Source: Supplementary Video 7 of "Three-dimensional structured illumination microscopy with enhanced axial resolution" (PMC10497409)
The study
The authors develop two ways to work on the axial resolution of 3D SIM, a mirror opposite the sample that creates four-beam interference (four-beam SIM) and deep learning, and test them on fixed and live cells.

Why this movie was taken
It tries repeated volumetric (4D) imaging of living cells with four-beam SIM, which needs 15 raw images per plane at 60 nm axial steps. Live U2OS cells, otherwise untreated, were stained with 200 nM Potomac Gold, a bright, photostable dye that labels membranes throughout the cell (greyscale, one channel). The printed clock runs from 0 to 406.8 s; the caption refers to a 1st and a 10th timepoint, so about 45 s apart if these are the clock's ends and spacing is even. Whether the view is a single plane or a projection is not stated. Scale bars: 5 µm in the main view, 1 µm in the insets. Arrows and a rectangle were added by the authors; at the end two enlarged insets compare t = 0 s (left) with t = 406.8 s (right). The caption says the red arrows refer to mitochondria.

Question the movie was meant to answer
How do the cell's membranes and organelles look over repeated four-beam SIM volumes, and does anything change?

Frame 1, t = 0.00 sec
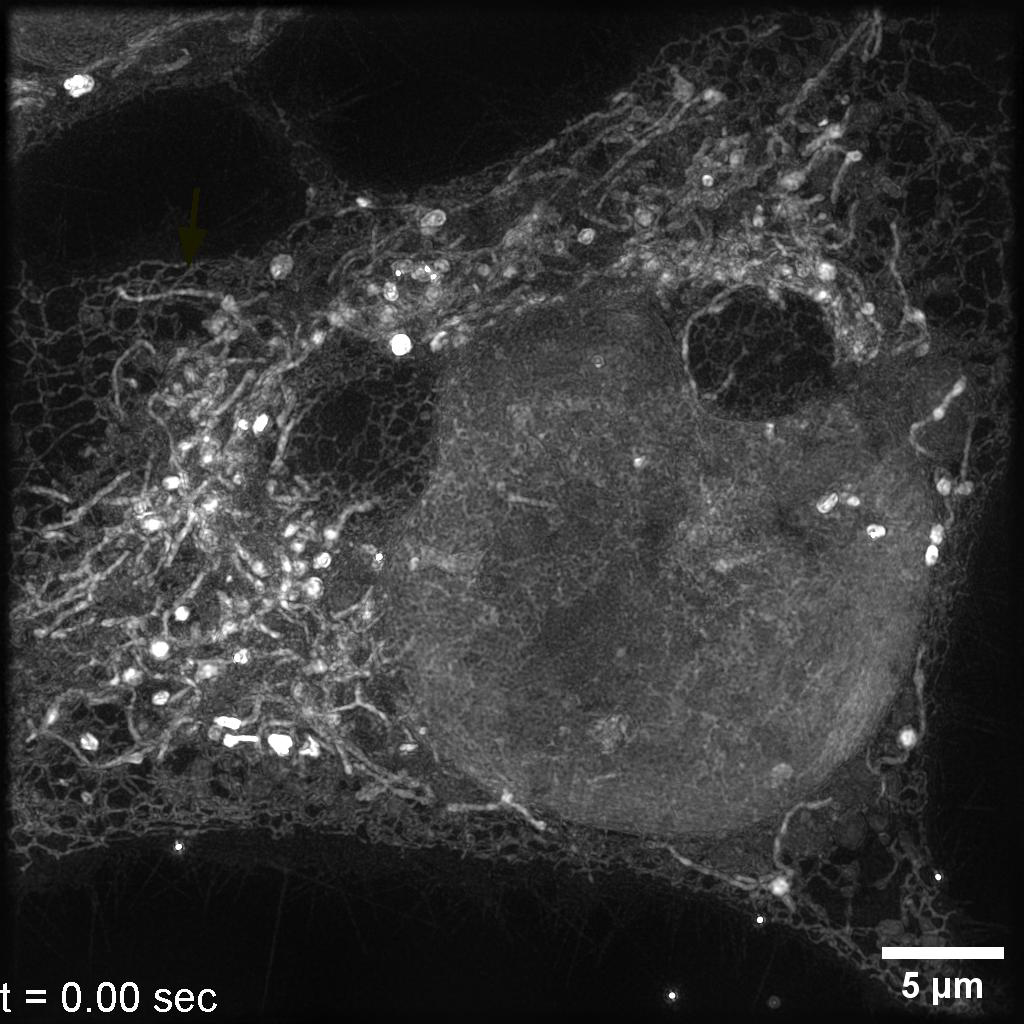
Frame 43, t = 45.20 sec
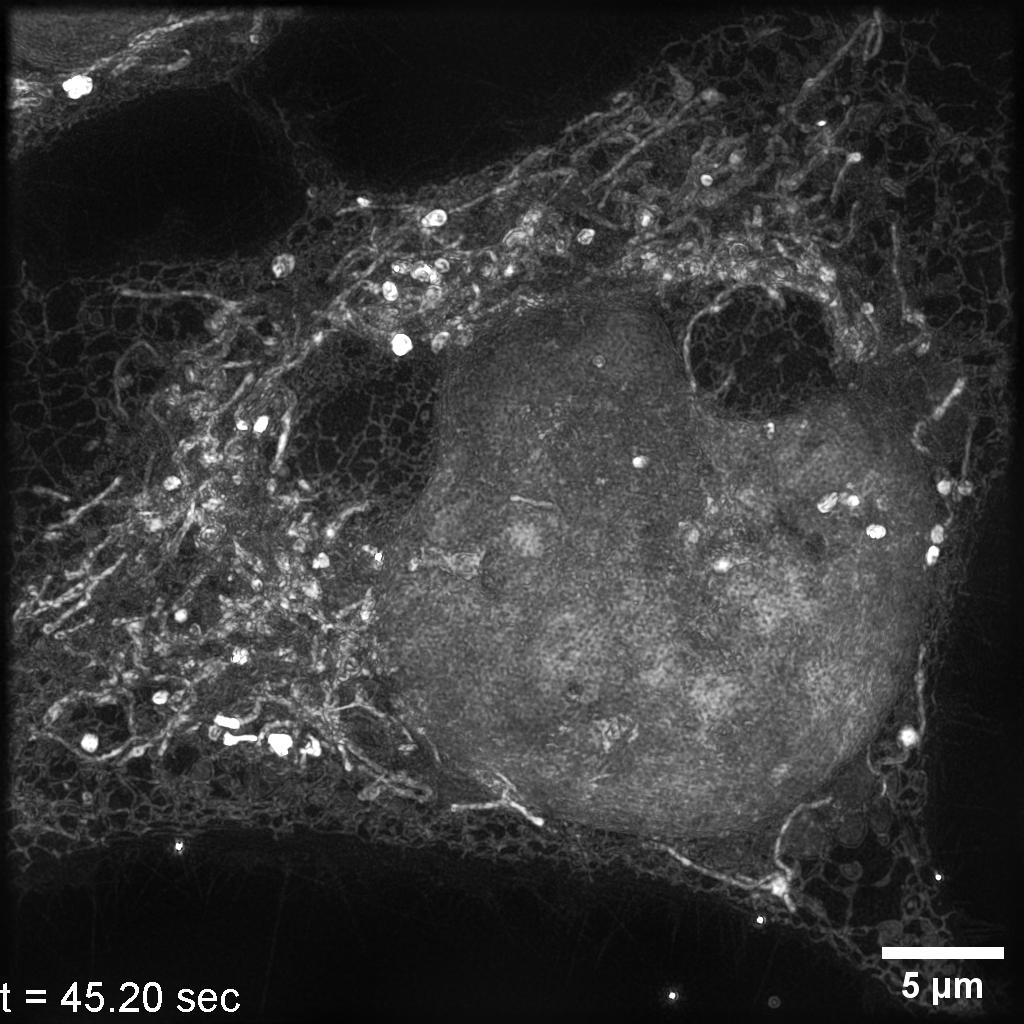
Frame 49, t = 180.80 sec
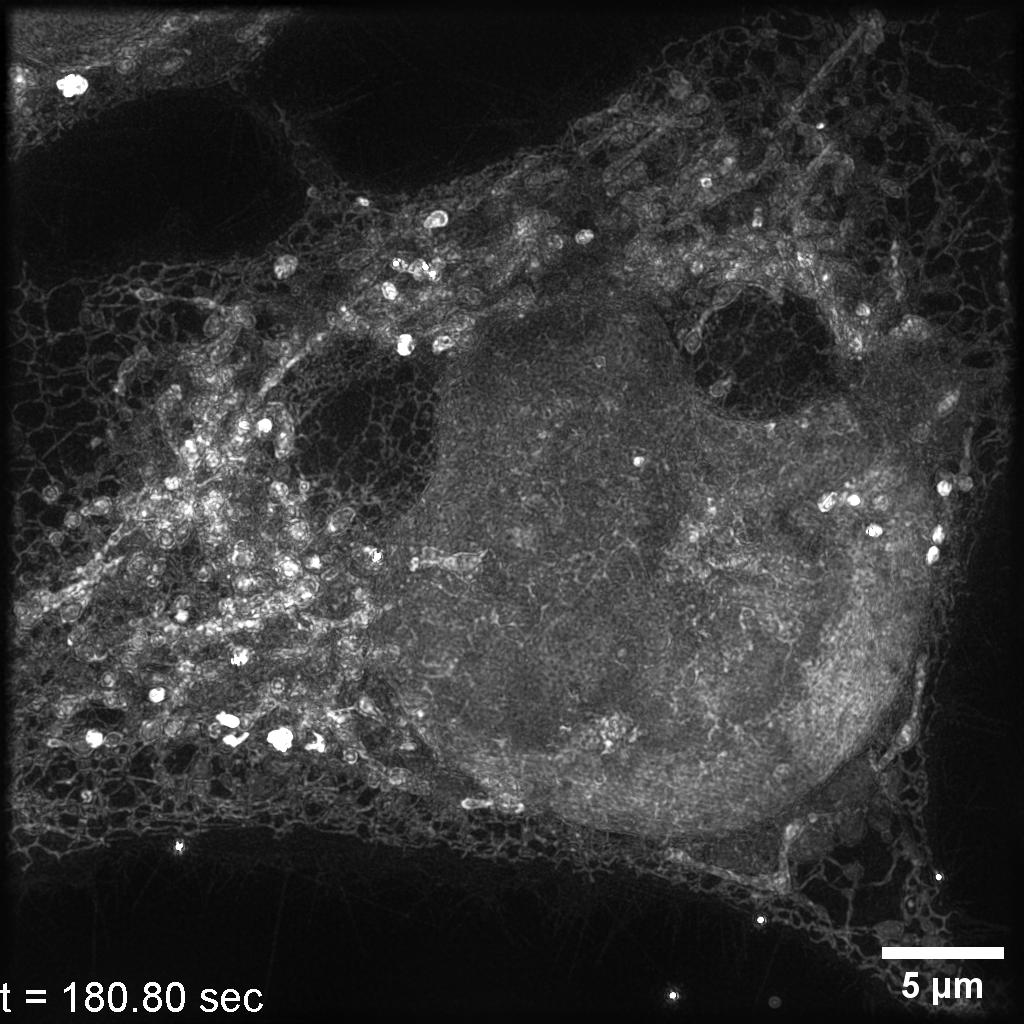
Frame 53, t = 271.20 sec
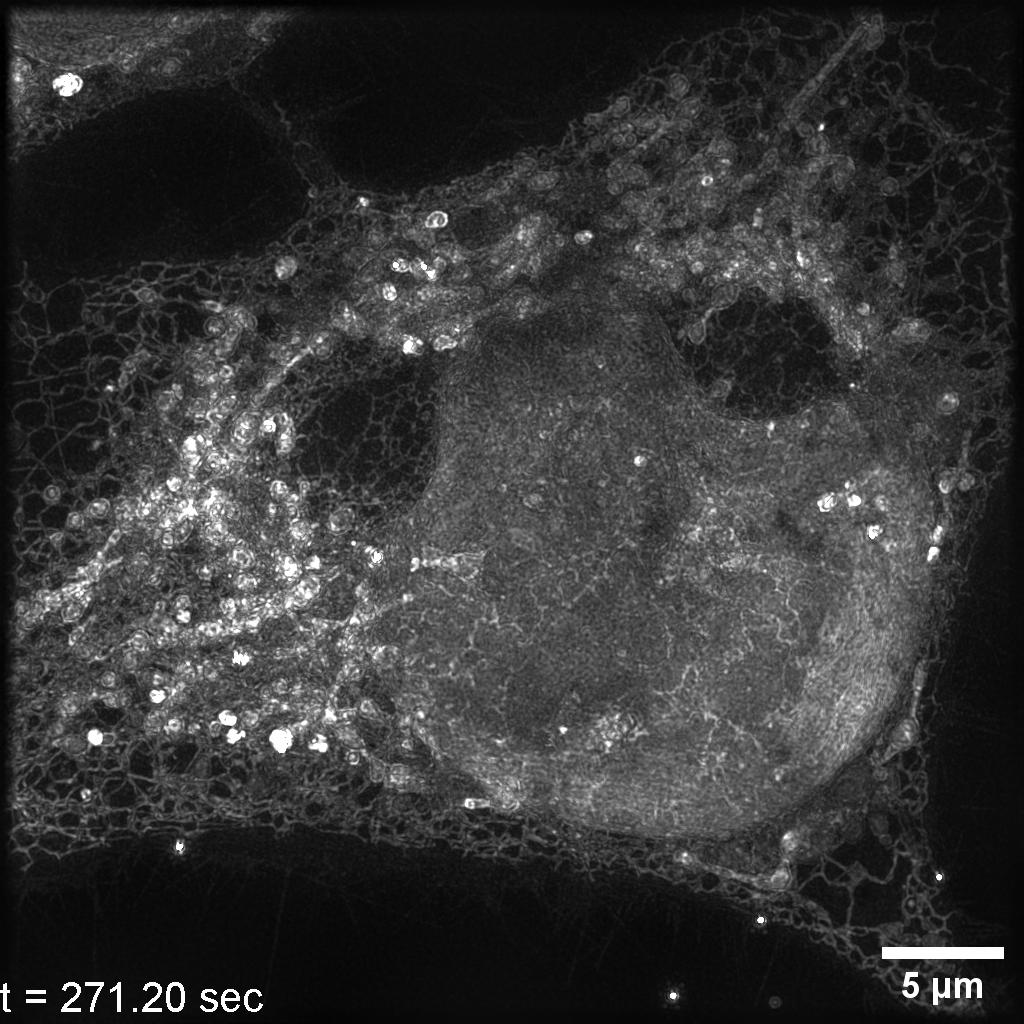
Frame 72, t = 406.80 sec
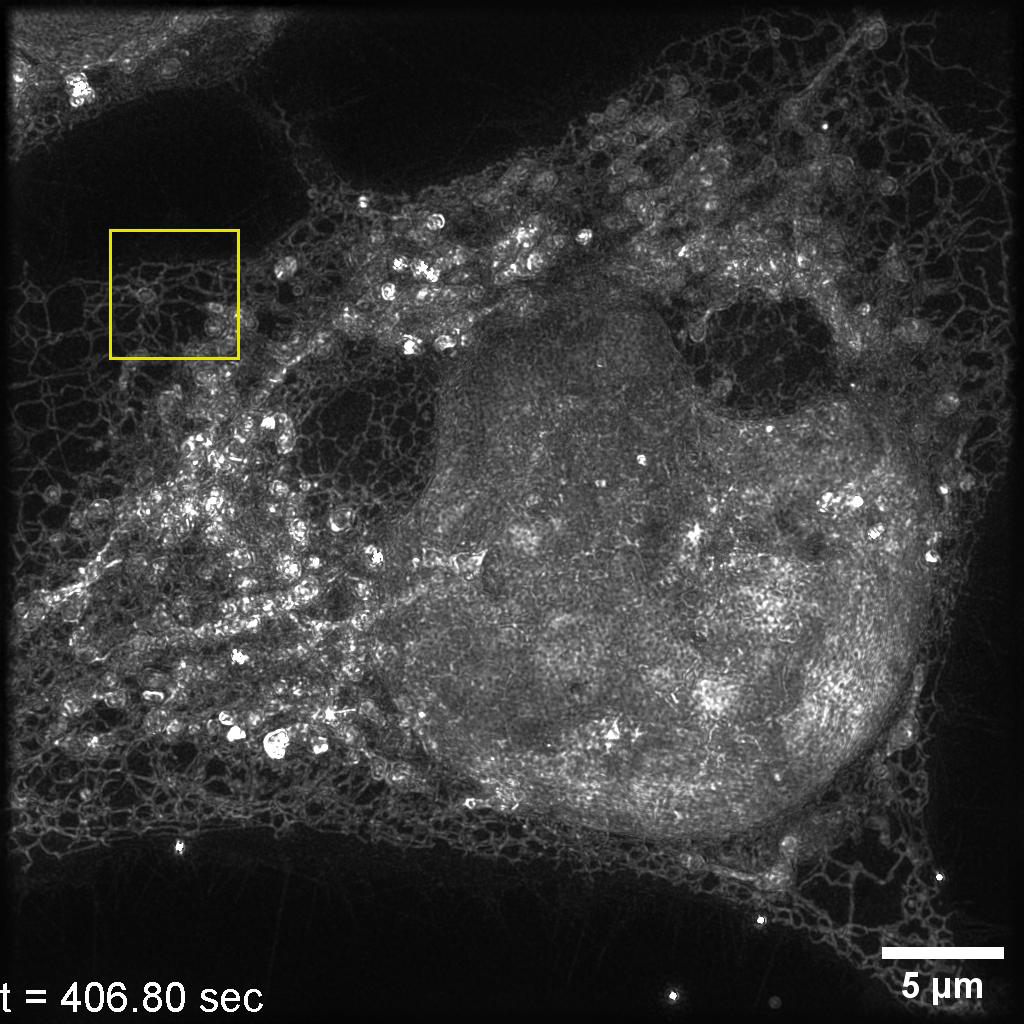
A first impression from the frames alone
A long mitochondrion pearls and rounds in place, with a possible leftover bridge. Seen: a thread about 4.5 µm long at 0 s bulges and beads, and ends as two hollow-looking bodies along its old path. At 406.8 s a faint strand lies on the line of the earlier bridge and is no brighter than ER. Inference: the tube was probably reshaped by pearling instability, and the two bodies may still be joined. Endpoint images alone would be read as fission plus swelling. Pearling under excitation is known from other cells; an unresolved bridge lasting minutes is the part worth testing.

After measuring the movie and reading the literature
Light-damaged mitochondrion splits, leaving no proven bridge
In one cell under damaging illumination, one thread-like mitochondrion shrinks into two swollen bodies that are briefly joined by a thinning strand; the faint line left at the end matches an endoplasmic reticulum line already there at the start, so a surviving bridge is not shown.

The deciding tests, an ER marker beside a mitochondrial one, matrix exchange, and a light-dose control, do not exist for this cell. What follows concerns one mitochondrion in one movie.

The event is real. The movie holds ten volumes 45.2 s apart, shown as maximum projections. In the boxed edge, a mitochondrion about 4.4 µm long opens into a hollow spindle at 136 s, is two bulges joined by a straight thin strand at 181 and 226 s, and from 271 s is two hollow bodies, the left one about 0.6 µm wide against 0.17 µm at the start. Drift is below one pixel.

What is the strand that remains? Its brightness relative to endoplasmic reticulum (ER) in the same frame falls from 2.85 at 90 s to 1.45 at 226 s and then stays at 0.99-1.10. The strongest evidence is that an ER-level line was already present below the mitochondrion at 0 and 45 s, with mean 1.03 and 0.99, on a course within about 80 nm of the late strand, whose mean is 1.01-1.11 by the same measure. The strand also changes from straight to kinked between 226 and 271 s. I therefore read the late strand as ER, and the strand at 181-226 s as a true tether.

Several measurements do not help this reading. No separate ER line is resolved beside the tether at 181-226 s, the spur is not measurably new, and body rounding and separation are gradual, so they do not date a break. A dim surviving tube on the ER cannot be excluded.

Of six readable mitochondria, all six thicken or round, but only this one ends as two bodies with a visible tether; one dumbbell merged into a single round body instead. Pearling is not established: two bodies, no spacing, no reversal. The two other movies opened are not matched tests.

The source paper already names phototoxicity. Supplementary Fig. 11g marks this mitochondrion as swelling from photodamage; it does not describe the tether. The nearest paper opened shows fission, thin tubules, swelling and shortening under photo-oxidation in HeLa cells by SIM; light-induced beads with intact necks are known in fibroblasts, and fission-independent shortening after uncoupling. Only a tether in two volumes of one mitochondrion is left as new.

Conclusion: observation confirmed; cause and scission inferred; a lasting bridge unlikely; biology already known.

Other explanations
1) Still joined to 407 s by a dim bridge (first reader): for, a continuous ridge remains near the old line, no break is imaged, and only 2-12% of random ER corridors are as continuous; against, an equal ER-level line was there at 0 and 45 s. About 0.15-0.2.
2) Pearling instability: for, bulges with a neck, and light-induced pearling is known; against, two final bodies only, irregular intensity peaks already present in the smooth tube at 0 s, no reversal, and by a review's criteria swelling without periodicity is swelling or indeterminate. No wavelength can be measured from 1 object. About 0.25 for the early step.
3) Ordinary division plus swelling: fits the two bodies; Drp1 untested. About 0.3; compatible with the best reading.
4) Fission-independent shortening as after uncoupling: fits the others; in F two bulges joined by a neck merged into one round body instead of splitting. About 0.3 as the cell-wide process.
5) Two overlapping mitochondria in projection from the start: continuous thread at 0-90 s argues against. About 0.05-0.1.
6) Drift, display or bleaching artefact: registration and within-frame ER normalisation argue against. Below 0.03.
Items 2-4 are labels for overlapping stages and need not sum to 1.

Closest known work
Nearest, opened: PMC10691360, SIM of HeLa mitochondria under photo-oxidation: fission over tens of seconds, 100-150 nm tubules lasting seconds, then swelling and shortening. Same: light-driven set of changes. Differs: added photosensitiser; protrusions rather than a tether between two halves. Left as new: only a tether seen in 2 volumes, 45 s apart, in 1 mitochondrion of one U2OS cell.
PMC11853634 (opened): light-induced reversible pearl-necklace mitochondria, membranes intact at necks by electron tomography, ER beside them; fibroblasts with Drp1 knockdown.
PMC5472732 (opened): inner-compartment constriction into beads before division at ER contacts; spontaneous or calcium-driven.
PMC5762872 (opened): tubes shorten to globules within minutes of uncoupling without fission; usually one body.
PMC10998583 (opened): pulled thin mitochondrial tubules disconnect, including in U2OS.
PMC13627768 (opened): review with criteria separating pearling, fission and swelling.
PMC12586885 (mechanism of mitochondrial pearling): not openable. PMC7478960: abstract only.

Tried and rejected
Fixed-corridor kymograph: a guide only, since the object curves. Random-corridor null: shows a continuous tubule but cannot name the organelle. Threshold aspect ratios of body 1: unreliable from 226-271 s on. Rounding and gap growth as a date for the break: withdrawn, since both are gradual. Spur as a new feature: withdrawn as a measurement, since its box value is flat. Intensity peaks as pearling: rejected, present in the smooth tube at 0 s. Body count by eye in other mitochondria: two of eight regions (G, H) were not readable and were left out. Video 8 as low-dose control: rejected. Potomac Gold literature search: nothing relevant.

